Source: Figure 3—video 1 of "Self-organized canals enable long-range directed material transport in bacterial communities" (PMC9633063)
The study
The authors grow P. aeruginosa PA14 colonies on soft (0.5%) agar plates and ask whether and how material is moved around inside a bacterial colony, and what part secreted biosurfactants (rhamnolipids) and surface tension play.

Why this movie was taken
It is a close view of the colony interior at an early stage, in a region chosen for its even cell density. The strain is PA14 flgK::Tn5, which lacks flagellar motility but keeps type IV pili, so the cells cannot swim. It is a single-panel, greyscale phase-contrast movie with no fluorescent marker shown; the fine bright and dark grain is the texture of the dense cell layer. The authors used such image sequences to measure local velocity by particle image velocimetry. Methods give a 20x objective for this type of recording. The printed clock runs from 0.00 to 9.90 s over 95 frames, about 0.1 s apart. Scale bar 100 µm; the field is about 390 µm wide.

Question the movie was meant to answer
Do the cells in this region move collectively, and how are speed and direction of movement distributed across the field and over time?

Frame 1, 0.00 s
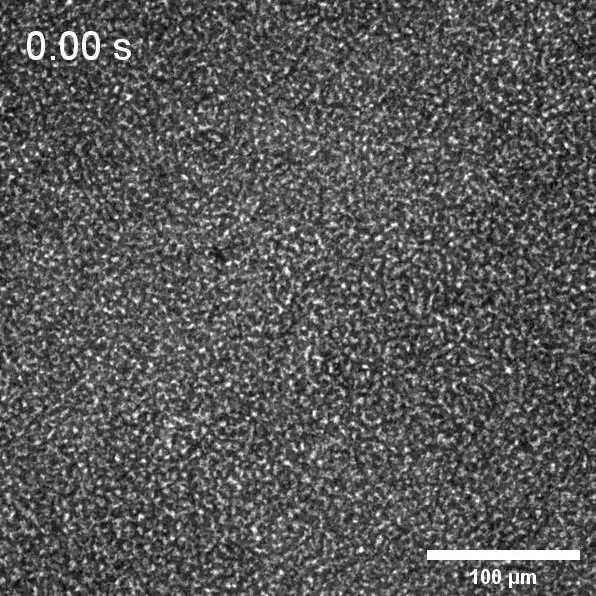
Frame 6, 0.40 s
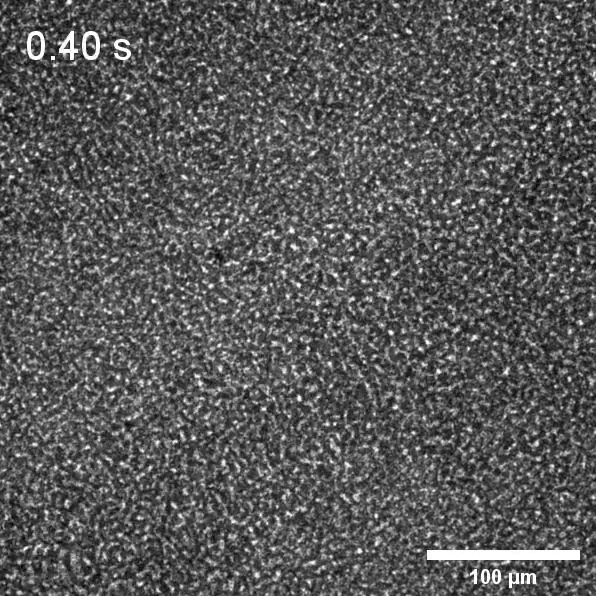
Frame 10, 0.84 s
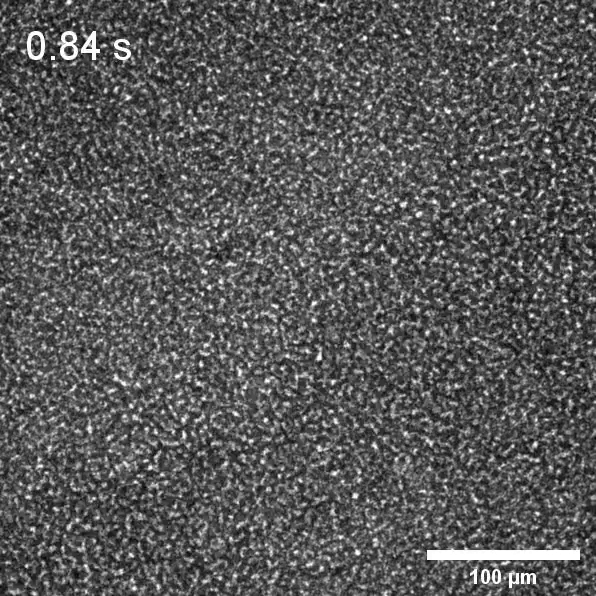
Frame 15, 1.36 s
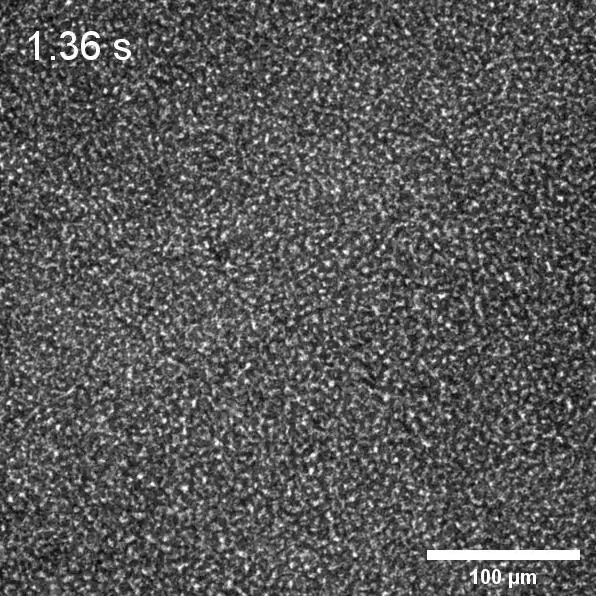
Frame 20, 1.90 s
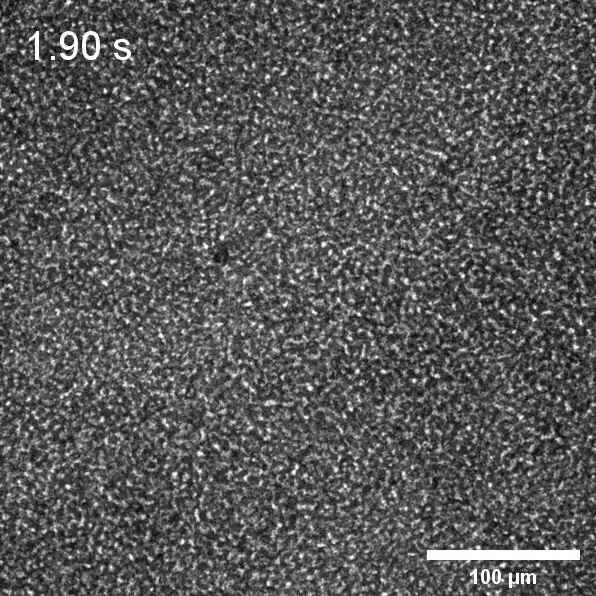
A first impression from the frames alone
A steady, fast stream of non-swimming cells runs through a layer as dense as its banks, with no visible wall or open channel. The notes measured about 20-26 µm/s in the middle, a band about 110 µm wide above 10 µm/s, and a smooth fall to a few µm/s or less on the flanks. The contact sheets show the same dense cell grain inside and outside this path throughout. From established knowledge, pili, growth and diffusion are too slow, and a flgK mutant cannot swim, so fluid probably carries the cells. What confines the flow is unexplained. Inference: a narrow strip with stronger drive or lower drag may organise flow before any visible canal opens.

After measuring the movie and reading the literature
Fast stream through dense bacterial colony: already published
In the one field filmed, a band of bacteria that cannot swim flows steadily at about 23 µm/s through a layer that looks the same as its slow banks, which is what the source paper made this movie to show; why the flow stays in a band is not settled by the movie.

What this movie cannot test comes first: layer height, driving force and the fluid's flow curve. It is one field lasting ten seconds, and no movie of a rhamnolipid-deficient or killed colony is available.

Within that field the observation holds. Bacteria that cannot swim stream diagonally from upper right to lower left at a peak of 23.3 µm/s, in a band about 103 µm wide at half peak, while the banks creep the same way at about 1-2 µm/s. In six of six time blocks the band is in place, its edges moving no more than 2.5 µm; shuffled frames remove it. The core speed rests on one-frame displacements, because longer lags lose correlation.

The band hardly shows in still texture: brightness ratio 0.95 and fine contrast 1.04 against the banks. Two results limit this. The core has about 5% fewer bright grains, and brightness picks out only two of four known streams in other movies; fine contrast changes by at least 14% in all four. A shallow groove or slight dilution therefore remains possible. A stream with no visible lane occurs in none of the five other movies.

None of this is new. Figure 3A maps this band, and Figure 3B plots its single-peaked brightness and two-peaked speed; the text describes distinct flow regimes in a homogeneous region before canals open. The reader called the confinement unexplained, but the authors propose shear-induced banding and test a cell-rhamnolipid mixture in channels. They also report that a rhamnolipid-deficient mutant lacks canals and microscopic flows and that injected rhamnolipids restore canals. Surfactant drive is thus well supported, by their other experiments and not by this movie.

The movie does carry one caution. I passed synthetic bands through the same measurement: sharp plugs with 5 and 15 µm edges came back as 6.0 and 15.5 µm, a smooth bell as 53 µm, and the real band gives 52 µm. So the band is truly smooth at the depth imaged, with no sharp boundary between two flow states. The two-peaked histogram is no proof of two states either: its fast pile-up over the middle is 3.1, between a sech bell (2.4) and a Gaussian (3.8), and far from a sharp plug (97). Banding with a broad or depth-blurred interface is not excluded. My earlier argument from long tails failed when a background was fitted, and is withdrawn.

Verdict: real, and the published point of the movie. Surfactant-driven carriage is about 0.85 likely (inferred); shear banding as main cause of confinement about 0.35, with stronger local drive (0.3) and a shallow groove (0.25) close behind. Height and velocity mapped together before a canal opens would decide.

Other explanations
(1) Shallow groove, thinner or more dilute lane: about 0.25. FOR: mature canals are thickness troughs over flat agar; about 5% fewer bright grains in the core; brightness failed to reveal 2 of 4 known streams. AGAINST: fine contrast changes by 4%, against at least 14% in 4 of 4 other streams. Not testable without height. (2) Locally stronger driving stress, such as a surfactant-rich lane or a canal outside the field: about 0.3. FOR: smooth bell, co-directed flanks. AGAINST: the authors argue stress is similar at equal radius, unmeasured in situ. (3) Drying or tilt drainage: about 0.05; no killed-cell control movie. AGAINST: text reports no flow in rhlA-minus colonies. (4) Swimming, pili or growth: <0.02, from strain and speed (established knowledge). (5) Tracking artefact: <0.01 for the band; uniform drift may contribute to the 0.6-1 µm/s flank speed. (6) A motionless layer below: unresolved; residual zero-shift correlation about 0.13 in the core and 0.11-0.18 in flanks, probably fixed optical pattern.

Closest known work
Nearest: PMC9633063 (opened), the source: same movie, band, speed, uniform-density claim and a proposed confinement mechanism. Left as new: nothing in the finding itself; only my shape caveat (smooth bell; bimodal histogram not diagnostic). PMC6470179 (opened): about 30 µm/s flow in a 20-30 µm channel in colonies of swimmers; similar speed, flagella-driven. PMC4613199 (opened): B. subtilis swarm film flow averaging 6.7 µm/s; flagellated and vortical, the passages read describe no fixed band. PMC6881698, PMC10327653, PMC10540860 (search openings only): fluid or surfactant flow in swarms.

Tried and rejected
Short square-window tracking under-read the core (11.6-20.1 µm/s) and strips replaced it. PIV failed in three canal movies, so stream masks there use temporal variance and canal ratios are approximate. Empty slow classes in the first comparison were redone. Tail length as evidence against a simple film: withdrawn after background fitting. Claim that the brightness measure finds open canals in general: narrowed to 2 of 4 streams.

